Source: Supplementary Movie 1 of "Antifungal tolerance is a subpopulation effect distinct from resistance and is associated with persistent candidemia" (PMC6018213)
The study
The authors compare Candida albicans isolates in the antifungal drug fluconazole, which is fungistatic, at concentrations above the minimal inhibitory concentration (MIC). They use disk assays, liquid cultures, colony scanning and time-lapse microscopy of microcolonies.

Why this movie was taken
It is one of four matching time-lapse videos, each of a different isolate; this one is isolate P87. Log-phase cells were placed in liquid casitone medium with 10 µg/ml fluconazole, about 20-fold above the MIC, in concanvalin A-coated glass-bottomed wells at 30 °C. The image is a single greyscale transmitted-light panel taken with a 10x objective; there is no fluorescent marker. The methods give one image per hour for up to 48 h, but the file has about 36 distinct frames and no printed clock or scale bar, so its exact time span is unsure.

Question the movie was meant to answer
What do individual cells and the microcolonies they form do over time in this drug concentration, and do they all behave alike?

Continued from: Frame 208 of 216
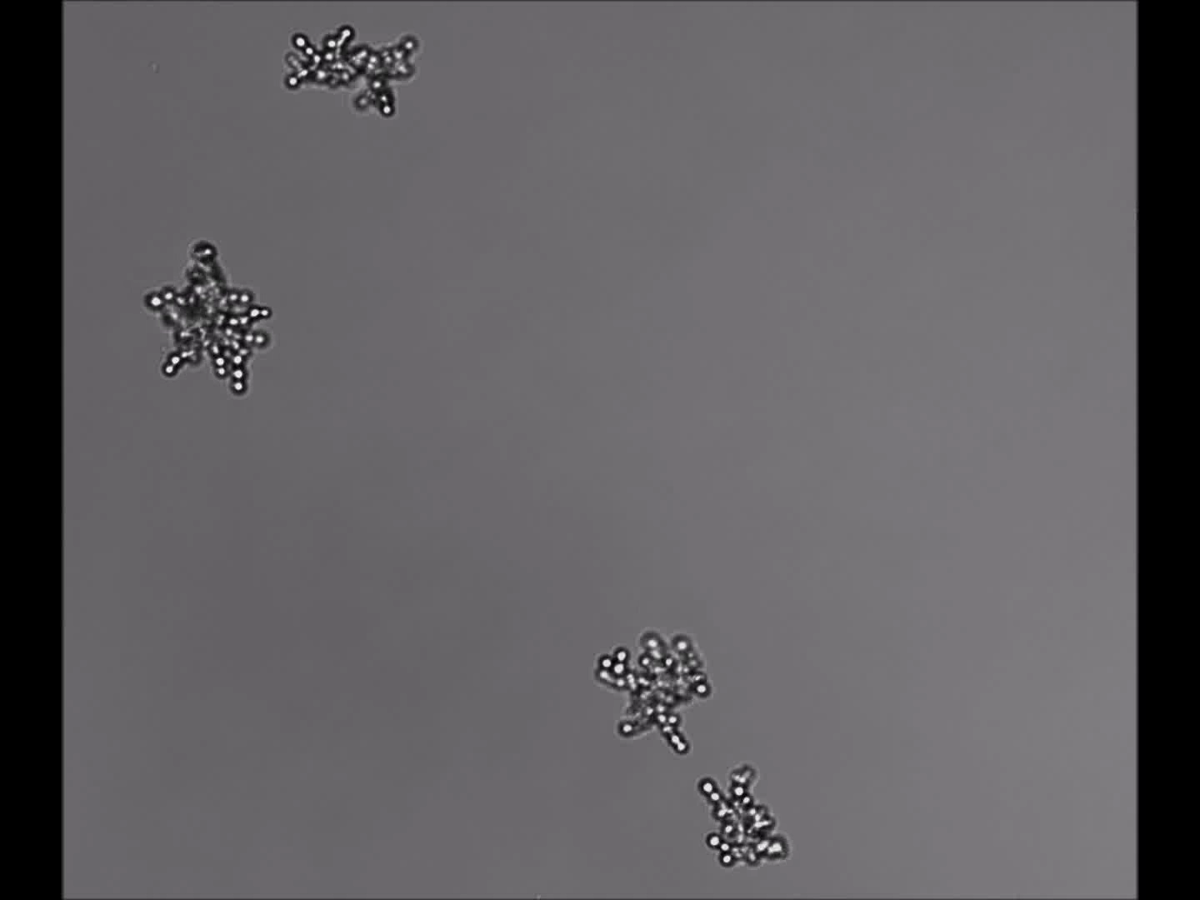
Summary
Fluconazole blocks Erg11, so growing cells use up or dilute their ergosterol while altered sterols accumulate, including a diol tied to growth arrest [PMC9040724]. Three *Candida albicans* microcolonies began with roughly eight, eight and three to five bodies. The file holds 24 images, nine frames each; if they are hourly, it spans about 23 h. The isolated colony nearly doubled its projected area in the first two steps and had almost quadrupled by frame 46 (about 5 h), or about two doublings. By frame 64 (7 h) all three had grown roughly four- to fivefold. Growth then fell: the isolated colony gained only about 24% from frame 64 to 109 (12 h) and about 15% more by frame 208 (23 h). The middle colony gained little after frame 82 (9 h). One likely late bud appeared on the isolated colony between frames 127 and 154.

This plateau favours limited division as sterol supply fails, not sustained tolerant growth. Daughters stayed attached, forming beaded, three-dimensional clusters without hyphae or visible lysis. Colonies rolled and travelled intact. A fourth arrived at frame 118, and the middle one relocated by frame 199, so movement must be separated from growth.

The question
In this isolate, cells first budded and built branched microcolonies, then division became very slow from about frames 82–127. All three original lineages followed this course, although the smallest kept gaining longest. Final size differences can largely reflect starting size, and no escaping branch appeared. The late arrival also changed little.

The three matching movies show that this slowing is not universal. From frame 136 to 208 P87's colonies gained about 7% in total area, whereas one AM2 colony gained about 60%, the P78 field about 80% and the already crowded SC5314 field about 28%. This agrees with P87's low reported growth inside the drug zone (FoG 0.29, against 0.41–0.68) and low supra-MIC growth elsewhere [PMC7316494]. AM2 also starts with a single cell that lags before budding. Three P87 lineages cannot exclude a rare growing subpopulation. Overlap and depth hide divisions, so very slow growth cannot be separated from arrest; viability and a drug-free comparison are missing.

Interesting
First, growth slowed only after about two doublings. This could be a sterol-dilution clock or diol poisoning; in other work cells also divide for several hours in fluconazole before bud emergence is delayed [PMC3958355]. I am confident of the delay, not its cause. Measure sterols over time and compare an *erg3* mutant, which makes little toxic diol.

Second, siblings stayed joined through rolling and transport, whereas contact between colonies came apart. All four isolates form attached clusters, so this is not special to P87. Fluconazole can make cytokinesis fail and produce chains [PMC3958355], and the Ace2-linked chitinase Cht3 is needed for separation [PMC12446338], but this movie reports neither. Compare drug-free cells, stain septa, and test whether added chitinase releases daughters.

Third, P87 stalled in a sparse field while far more crowded SC5314 kept adding cells. General nutrient exhaustion is therefore a weaker explanation, though the wells and isolates differ. I am fairly confident that P87 slows more; exchanging the medium while keeping the drug, and then washing the drug out, would test nutrients and reversibility. Late cells look rounder, but the spacing between neighbouring bodies stays about the same from frame 37 onward, so enlargement is not shown.

